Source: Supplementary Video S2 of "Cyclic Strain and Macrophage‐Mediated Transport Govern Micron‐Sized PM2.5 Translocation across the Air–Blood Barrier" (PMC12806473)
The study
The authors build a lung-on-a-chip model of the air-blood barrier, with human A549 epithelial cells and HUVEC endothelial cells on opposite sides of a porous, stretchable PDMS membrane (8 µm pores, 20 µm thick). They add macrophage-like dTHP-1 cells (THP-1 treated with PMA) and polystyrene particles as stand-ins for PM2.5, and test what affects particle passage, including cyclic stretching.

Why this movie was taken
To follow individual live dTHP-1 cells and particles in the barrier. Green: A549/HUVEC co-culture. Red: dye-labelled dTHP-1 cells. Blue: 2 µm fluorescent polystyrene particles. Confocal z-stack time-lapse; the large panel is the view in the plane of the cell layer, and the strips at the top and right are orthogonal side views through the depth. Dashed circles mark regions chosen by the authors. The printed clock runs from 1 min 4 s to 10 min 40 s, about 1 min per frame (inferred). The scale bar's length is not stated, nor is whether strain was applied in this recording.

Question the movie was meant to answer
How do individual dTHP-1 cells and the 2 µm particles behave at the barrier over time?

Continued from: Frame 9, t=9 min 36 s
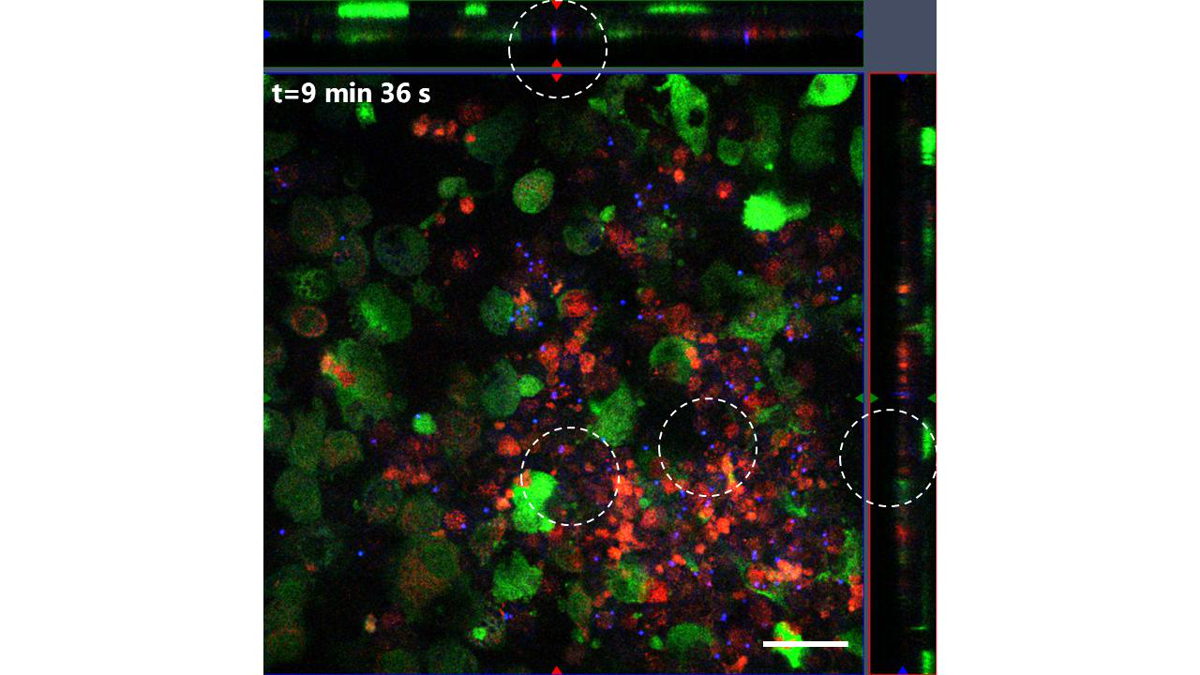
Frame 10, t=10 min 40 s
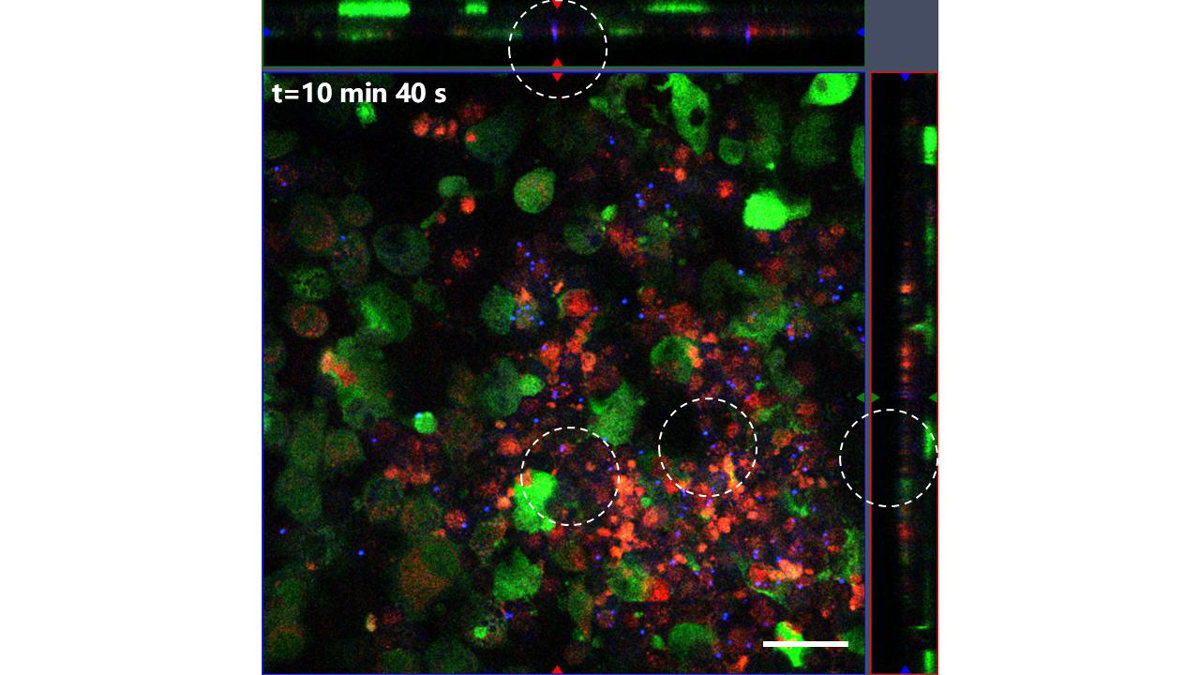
The barrier ends the recording with its particles still held among the dTHP-1 cells. In the left circled region, the particle that travelled earlier sits against a fuller dTHP-1 body that hugs one side of it, but attachment and engulfment cannot be told apart. In the right circled region, two particles keep their spacing beside a dTHP-1 cell that now looks more ring-like, with a dimmer centre. That could be the cell's dye-poor interior coming into the plane rather than a phagosome forming. A faint rounded outline also appears below them, probably a cell edge brought in by a slight depth change.

Elsewhere one dTHP-1 cell shows a thin process sharply. Its two ends were already visible in earlier frames, so it has probably come into focus rather than grown. The particle on the rim of a dTHP-1 cell stays bright in one side view and faint in the other, still near the dTHP-1 level.

Over nearly ten minutes, dTHP-1 signal in this plane has spread over about three times its starting area, while particles and several fixed barrier cells kept their brightness. dTHP-1 cells have probably settled into this level, although part of the rise could be optical. Most particles stayed put. One came in from the far side with dTHP-1 signal and joined this level, but none reached the bright barrier cells. Monocytes can cross a HUVEC layer within minutes (PMC13403075); a full crossing here also includes a 20 µm membrane and a second cell layer, so slower transport remains possible.

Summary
In this model alveolar wall, A549 and HUVEC cells occupy two levels, presumably on either side of the unlabelled porous membrane, while dTHP-1 cells and most visible particles sit together near one of them. Known macrophages probe, bind and engulf 2 µm particles, then shift them by cortical movement, vesicle traffic or crawling.

Most particles moved by less than one apparent diameter over the whole recording, which suggests that cells or surfaces held them. One in the left circled region behaved differently. At 1:04 it lay clear of the dTHP-1 level, on the side away from the bright barrier cells. At 2:08 it met dTHP-1 signal beside a bright barrier cell, and by 4:16 it had joined the dTHP-1 level. Between 2:08 and 5:20 it travelled more than five diameters sideways, fastest between 3:12 and 4:16 (at least about 5 µm in a minute), with small dTHP-1 patches alongside. It then stayed near that place to 10:40, apart from about one diameter of rocking at 8:32.

Meanwhile dTHP-1 signal in the plane spread to about three times its starting area. Particles and dTHP-1 cells ended at the same level, without resolved crossing to the other.

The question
The movie answers this partly. Most dTHP-1 cells stay put in clusters, and many particles stay on or beside them throughout (1:04, 6:24, 10:40). One particle moves in depth and sideways in company with dTHP-1 signal (1:04 to 5:20), the best evidence here for transport by a macrophage. Only small patches of dTHP-1 signal move with it, so a protrusion or cell edge may have carried it rather than a whole crawling cell, and minute-long gaps leave its path slightly uncertain. It enters the dTHP-1 level from outside but does not reach the bright barrier-cell level. The particle in both side views at 8:32 is a different one, on the rim of a dTHP-1 cell. No frame clearly shows engulfment, or a cell or particle passing through a pore. In another A549 model, macrophages did not detectably pass 3.4 µm capsules across the epithelium to dendritic cells (PMC5099832), so slow or rare crossing would be no surprise. Without a control the movie cannot show that dTHP-1 cells alter passage.

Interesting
First, a particle in the dark gap beside the right circled region drifts about six diameters in nine and a half minutes without clear dTHP-1 signal. It may slide on membrane or ride a cell outside the plane. Confidence is high for the motion, low for the cause. The same recording without dTHP-1 cells would test this.

Second, the rise in dTHP-1 signal appears in the side views as well as in the plane, and some dTHP-1 columns become narrower in depth, while particles and several barrier cells hold their brightness. dTHP-1 cells settling and attaching at one level would fit, but optical change could contribute. Confidence is moderate for the rise, low for the cause. Full stacks with a fixed reference dye would separate these.

Third, a tight particle group stays on a pale barrier cell beside dTHP-1 signal, spreading slightly and gaining a visible member by 4:16, and some barrier cells carry diffuse or patchy dTHP-1 dye. Barrier cells may capture particles and dTHP-1 fragments, or dTHP-1 cells may overlap them; bleed-through is possible. Confidence is low. Single-label controls, membrane dyes and quenching of outside particles would test this.

Fourth, both cell levels shift together through the imaged depth by about three-fifths of the gap between them, half of it by 4:16, and the displayed plane follows them. Flexible membrane deflection could do this, but stage drift is at least as likely. Confidence is high for the shift, low for the cause. Beads fixed to membrane and chip frame, with pressure recording, would distinguish them.

